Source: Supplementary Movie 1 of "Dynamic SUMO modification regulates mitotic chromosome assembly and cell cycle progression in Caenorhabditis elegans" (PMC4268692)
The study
The authors use the first division of the C. elegans embryo to ask whether attaching SUMO to proteins, and removing it, matters for cell division. They deplete single pathway components by feeding worms RNAi bacteria, then film the embryos those worms produce. C. elegans has one SUMO gene, smo-1.

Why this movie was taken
It compares an untreated embryo with one depleted of SUMO itself. Left panel: wild type. Right panel: smo-1(RNAi). Both embryos express GFP-H2B, which marks chromatin, and GFP-γ-tubulin, which marks centrosomes. Both markers are GFP, so they appear together in one greyscale channel and colour cannot separate them. Live widefield imaging (DeltaVision), one image every 10 s. The area below the grey bar is empty in the frames seen. No clock or scale bar is visible in those frames, and the time of the first frame is not stated.

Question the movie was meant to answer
Does depleting SUMO change how chromosomes and centrosomes behave during the first embryonic division, and if so, how and when?

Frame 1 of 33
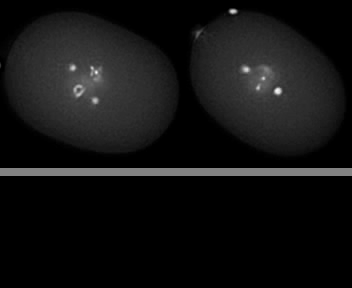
Each panel shows a one-cell embryo preparing its first mitosis. Egg and sperm each contribute a pronucleus with six chromosomes, and the sperm brings the centrioles that build both centrosomes. Normally the pronuclei meet, centre and rotate with the centrosomes, and their envelopes then break down enough for microtubules to capture the holocentric chromosomes, align them on one plate and pull the sisters apart. SUMO is attached to and removed from target proteins, so depleting SMO-1 tests whether this cycle is needed for any of those steps.

The wild-type embryo is in late prophase or early prometaphase: GFP-H2B marks two separate sets of condensed chromosomes, one per pronucleus, and the γ-tubulin-rich centrosomes flank the junction between them. Their axis is still about 35° off the cell's long axis, so rotation is unfinished. No plate has formed. The faint haze around the chromatin is probably unincorporated histone still in the nuclear region.

The smo-1(RNAi) embryo has also assembled two centrosomes, similarly spaced around central chromatin and already in line with its long axis, so depletion has not blocked these early steps. Its chromatin appears as a diffuse arc and a few bright spots, but focus or a slight stage difference could explain that, and also its brighter centrosomes. The bright body at its edge is probably a polar body. No defect can be called yet.

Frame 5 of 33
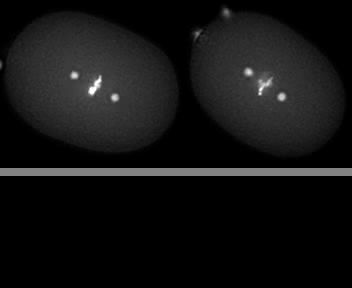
Over about 40 s, the wild-type embryo goes from two parental chromosome sets to a near-continuous metaphase plate. Each GFP-H2B set first compacts into its own short bar, then the two bars line up end to end and join midway between the centrosomes. Spindle microtubules are probably capturing the holocentric chromosomes along their length and balancing pulls from both poles. The centrosomes move apart by about 15%, their axis rotates to within 10° of the long axis, and the assembly shifts by about 6% of embryo length toward the presumed posterior.

The histone haze fades over the same frames in both embryos, consistent with the pronuclear envelopes becoming permeable and placing the two at a similar stage.

The smo-1(RNAi) embryo also gathers its chromatin between the centrosomes, so SUMO depletion has not prevented capture or congression; its spindle shifts less and hardly lengthens. Its plate is less orderly: nearly a bar 10 s earlier, it now looks branched, with fainter chromatin toward one centrosome. That could be incomplete alignment, or a tilted plate or focus change. Centrosome brightness now matches wild type, arguing against a lasting difference in γ-tubulin recruitment.

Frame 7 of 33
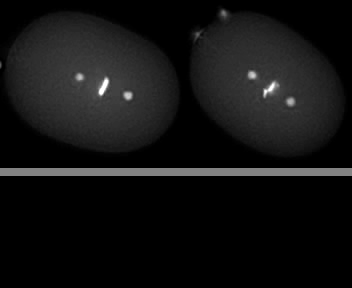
The wild-type embryo completes metaphase alignment within about 20 s: the knobbly GFP-H2B plate tightens into a straight, compact bar across the spindle axis, as expected if most kinetochores now have balanced attachments to both poles. The spindle lengthens by roughly a tenth and the whole assembly moves a further 5% of embryo length away from the end bearing the presumed polar body, while the embryo's outline stays put. That end is usually anterior, so this is probably continuing posterior displacement, driven in other work by stronger cortical dynein pulling at the posterior.

The SUMO-depleted spindle lengthens and shifts by similar fractions, so these forces appear intact. Its chromatin does not settle, however: it passes from a branched figure through a looped one to a bar with a spur at one end and fainter material at the other. Sharp centrosomes make defocus less likely, though an obliquely viewed plate remains possible. Persistent irregularity strengthens the case for faulty alignment or chromosome organisation, or slower alignment. Neither embryo has separated its sisters.

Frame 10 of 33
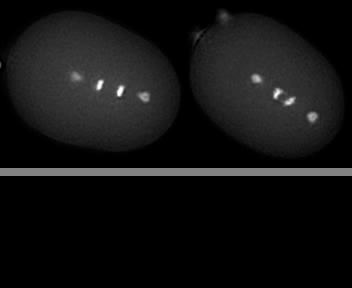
Both embryos enter anaphase, and the SUMO-depleted one separates its sisters poorly. In wild type, the plate splits within 10 s into two parallel GFP-H2B bars that keep moving apart cleanly. Their distance to the poles hardly changes while the spindle lengthens by over a third, so spindle elongation (anaphase B) does most of the work. The presumed posterior centrosome travels farthest, then loosens into a crescent, probably as cortical pulling deforms its γ-tubulin-containing material.

The smo-1(RNAi) spindle elongates by nearly half and also shifts posteriorly, so pole-pulling forces still work. Its chromatin first widens into a ragged block, then splits into two bent masses still joined by faint strands. The masses are only about 60% as far apart as in wild type, and the poles pull away from them instead of carrying them along. These strands look like chromatin bridges, perhaps from unresolved sister DNA, persistent cohesion or faulty attachments. Timed from the loss of the histone haze, anaphase starts about 40–50 s later in both embryos despite the irregular plate, which argues against a long checkpoint arrest in this window; a delay before the first frame would be missed.

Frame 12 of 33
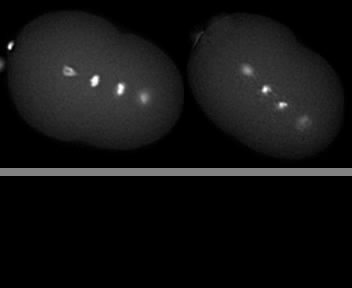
Both embryos move from anaphase into the start of cytokinesis while their spindles keep elongating. The wild-type cortex begins folding inward near the spindle midzone on both sides, soon deeper on one, and its parallel chromatin bars move farther apart with a clear gap. The SUMO-depleted cortex indents about 10 s later and mainly on one side, so its spindle can still position a furrow. RhoA-driven actomyosin contraction, known from other work, is the likely engine.

In smo-1(RNAi), the bent masses gain ground, reaching about four-fifths of the wild-type spacing. The joining strand stretches and fades, leaving only faint material between them. Pole separation may be pulling the linked sisters apart, although strand thinning, breakage or loss of focus cannot be distinguished. This narrows the earlier lag but does not show clean segregation.

Both spindles swing sideways, consistent with the cortical pulling that rocks anaphase spindles. The wild-type anterior centrosome now opens into a hollow wedge, probably under similar tension; the blurred smo-1 posterior centrosome has probably left focus.

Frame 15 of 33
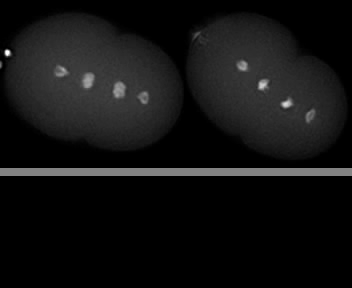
Both embryos progress through telophase, but the SUMO-depleted chromatin fails to relax on the wild-type schedule. Over 30 s each wild-type chromatin mass swells into a lobed, dimmer body, as expected when condensed chromosomes loosen and the same GFP-H2B spreads over a larger area, probably as daughter nuclei begin to reform. The smo-1(RNAi) masses stay small, bright and angular, with short tails. Furrows now indent both sides of each embryo, and the depleted one is no longer behind, so a general delay in mitotic exit is unlikely. Entangled or mispackaged chromatin, or a defect in nuclear reassembly, could explain the lag.

The poles separate about 10% farther in both, while the depleted masses reach roughly nine-tenths of wild-type spacing. The joining strand recedes into the tails, suggesting that it broke or resolved, although a thin thread could escape detection.

All four centrosomes now look hollow, consistent with normal γ-tubulin-scaffold disassembly under cortical pulling. The smo-1 posterior centrosome sharpened within 10 s, supporting defocus earlier.

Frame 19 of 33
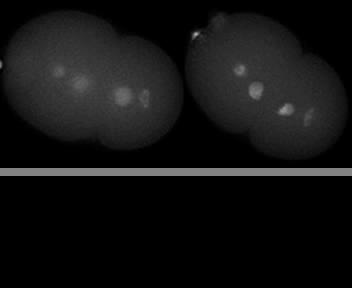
Wild-type chromatin becomes two smooth, round GFP-H2B bodies within 20 s, as expected when decondensing chromosomes are enclosed together in re-forming nuclei that take up protein and swell. The envelope itself is unlabelled. The later fading of the anterior nucleus and its centrosome together is probably defocus.

The smo-1(RNAi) masses loosen only slightly over those 20 s and stay angular, although they begin to dim. The anterior one then swells and rounds, while the posterior one expands less and keeps a bright core and a tail pointing back toward the division plane. They now have about the width wild-type masses had 30–40 s earlier, so decondensation is late rather than blocked. The tail probably marks chromatin dragged by the earlier bridge, which could hinder smooth nuclear packaging.

Pole spacing barely changes in either embryo, so the daughter masses now separate by moving toward their centrosomes. They move less without SUMO, dropping back to about four-fifths of wild-type spacing. Furrows deepen in both, and the posterior γ-tubulin scaffolds break up or stretch and fade, supporting continued mitotic exit.

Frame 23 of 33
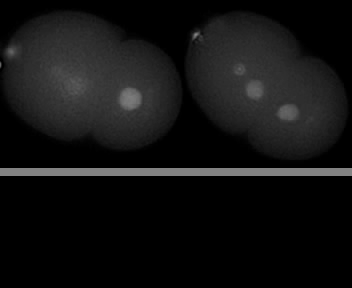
The SUMO-depleted embryo now rebuilds rounded nuclei, confirming that exit from the condensed state is delayed rather than blocked. Its posterior mass loses its bright core over about 20 s, then swells as GFP-H2B becomes even; the tail shortens to a small point, so most trailing chromatin has probably been drawn into the nucleus. Both nuclei are still only about four-fifths as wide as the sharply focused wild-type posterior nucleus. That nucleus also gains total GFP-H2B, by about 70%, whereas the depleted anterior nucleus gains almost none and the posterior one about a third. Wild type is therefore already refilling its nucleus, probably by import, and the depleted nuclei are late or slow to do so. DNA loss cannot be judged.

The wild-type nuclei move farther apart, the posterior one shifting toward its pole, while the depleted nuclei gain little and stay at roughly 70% of that spacing.

The posterior γ-tubulin scaffolds nearly vanish in both embryos. The smo-1 anterior one shrinks to a ring around a central dot, probably residual material around the centrioles; its wild-type counterpart is too defocused to compare. Furrows deepen slightly, but without a membrane marker completion is unclear.

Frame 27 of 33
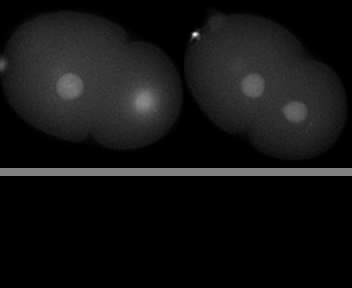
Both embryos are now in the nuclear growth phase that follows mitosis, and the SUMO-depleted nuclei are catching up. The smo-1(RNAi) anterior nucleus widens by about a quarter in 40 s and the posterior one rounds up; both hold even GFP-H2B and gain about half again as much of it in total, so nuclear import and chromatin expansion probably work after their late start. The anterior nucleus reaches about 90% of the width of its wild-type counterpart, which returns to focus round and smooth, confirming that its earlier fading was optical. The smo-1 posterior nucleus still shows a small point facing the division plane, probably a remnant of the bridge; it is hard to see in the middle of this interval, so focus affects it.

Daughter nuclei move apart in both embryos, but the depleted pair gains only about half as much and sits at roughly 65% of wild-type spacing. Residual linkage or weaker nucleus–centrosome coupling could explain this.

The smo-1 anterior γ-tubulin ring fades almost completely, while a tiny posterior dot, probably centriole-associated, remains, consistent with continued scaffold disassembly.

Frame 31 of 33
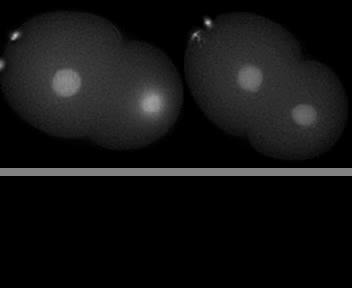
The SUMO-depleted embryo is recovering both nuclear shape and nuclear spacing. Its posterior nucleus blunts the point facing the division plane within about 20 s and ends as a smooth oval: the trailing chromatin has probably been drawn in, or has detached without leaving a visible fragment.

The smo-1(RNAi) nuclei also move apart by about 30%, against about 15% in wild type, raising their spacing from 65% to 75% of the wild-type value. About half of the gain comes in the last step, so motors or centrosome-linked forces can still move these nuclei. Release of a residual tether could explain the order, but no strand is visible, and late nucleus–centrosome coupling fits too.

The in-focus anterior nuclei grow slightly in both embryos, leaving the depleted one at about 90% of wild-type width. Both also gain about half again as much total GFP-H2B, while the depleted posterior nucleus gains only about a fifth. Histone import thus continues, as expected of nuclei preparing and copying their DNA, but it may be weaker in that nucleus. The depleted embryo's posterior centrosomal dot fades from view, through γ-tubulin loss or defocus. GFP-H2B shows no clear new condensation, so neither cell is visibly preparing its next mitosis.

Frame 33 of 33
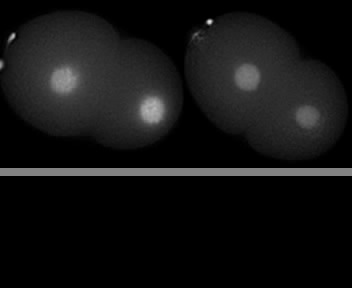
The SUMO-depleted embryo ends the movie with two smooth, round nuclei that are still closing the gap with wild type. Its posterior nucleus goes from oval to round, and its nuclei move about 9% farther apart over 20 s, against roughly 6% in wild type. They reach just over three-quarters of wild-type spacing, or about four-fifths after allowing for an embryo some 6% shorter, so nuclear positioning forces remain active, probably through microtubules and motors.

GFP-H2B becomes clearly brighter and more granular in the wild-type posterior nucleus as it comes into focus. The anterior one is mottled too, but little more than 30 s earlier, and the depleted nuclei stay more even. This could be early chromatin reorganisation for the next cycle, but the focus shift alone may reveal texture that was already there.

In this single pair, SUMO loss spared centrosome assembly, spindle elongation and furrowing, but disturbed chromosome alignment, sister separation and timely decondensation. The final nuclei look nearly normal, though this cannot exclude DNA damage or chromosome loss. Which SUMO targets are responsible remains open.

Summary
Before the first division, the egg and sperm pronuclei each contribute condensed chromosomes, which spindle microtubules from two centrosomes align and separate. Taking frame 1 as 0 s, the wild-type embryo rotates its spindle into the long axis, joins its two parental sets into a nearly continuous plate by 40 s and a tight bar by 60 s. By 90 s the sisters are cleanly apart, as the spindle elongates and shifts toward the presumed posterior, probably under cortical pulling. The furrow appears on both sides around 100–120 s and deepens while the chromatin swells. Round nuclei form by 160–180 s, then grow, gain GFP-H2B and move apart as γ-tubulin scaffolds disassemble.

The smo-1(RNAi) embryo keeps nearly the same clock for anaphase and furrowing, but its plate is irregular and strands join its sisters at 90 s. Its chromatin is still compact at 140 s. Nuclei round up from about 180–220 s, one with a point toward the division plane until about 280 s, and refill with histone late. By 320 s both are smooth but closer together than in wild type.

Times assume the stated 10 s per image. This pair runs roughly 1.5–2 times faster per frame than companion movies from separation to furrow, so comparisons between panels are safer than absolute times.

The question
Partly. In this pair, SUMO depletion changes chromosome behaviour much more than centrosome behaviour. Alignment is disorderly (frames 5 and 7), sisters stay joined by chromatin in early anaphase (frame 10), and decondensation lags by about 30–45 s (frames 15–21). Centrosomes are present, the spindle elongates, and γ-tubulin scaffolds open and disappear much as in wild type (frames 10–27), so no lasting centrosome defect is evident. The movie shows when behaviour changes but not how: it labels neither SUMO, its targets, kinetochores nor microtubules. A companion embryo with tagged SUMO shows it in the pronuclei, faintly on the plate and separating sisters, then back in the daughter nuclei, which fits a role at chromosomes. But a companion ubc-9(RNAi) embryo, depleted of the SUMO-conjugating enzyme and lacking that plate signal, still forms a straight plate and two clean sets. One embryo per condition, shifting focus and unmeasured depletion prevent generalising.

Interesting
Anaphase starts nearly on time despite the disordered plate: about 40–50 s after the histone haze fades in both. The checkpoint may be satisfied, weak, or itself SUMO-dependent. In another one-cell mutant with bridges it lengthens mitosis by only about a minute, in the step up to alignment (PMC11022077), so a delay before frame 1 would be missed. Timing confidence is moderate. Time envelope breakdown to anaphase in many embryos, with and without checkpoint depletion and a spindle poison.

The bridge fades, and the posterior tail later disappears into a round nucleus. Sister DNA may be resolved late, or broken and repaired. A companion top-2(RNAi) embryo also keeps its sister sets close together in anaphase, so unresolved DNA could give this picture; bridges also occur occasionally in control embryos at 25 °C (PMC11022077). I am fairly sure of the shapes, unsure of the DNA's fate. Use z-stacks with cohesin, condensin or topoisomerase II markers, and RPA-1 or RAD-51 to detect damage.

The depleted nuclei are at about 65% of wild-type spacing at 260 s, then just over 75% at 320 s, while their histone content starts rising late. A tether or late nucleus–centrosome coupling could explain the spacing; late envelope closure or import could explain the histone. I trust the spacing, the histone less because focus shifts, and the final wild-type granularity least. Cut any residual link by laser, label centrosomes, envelope and an import reporter, and film through the second division.

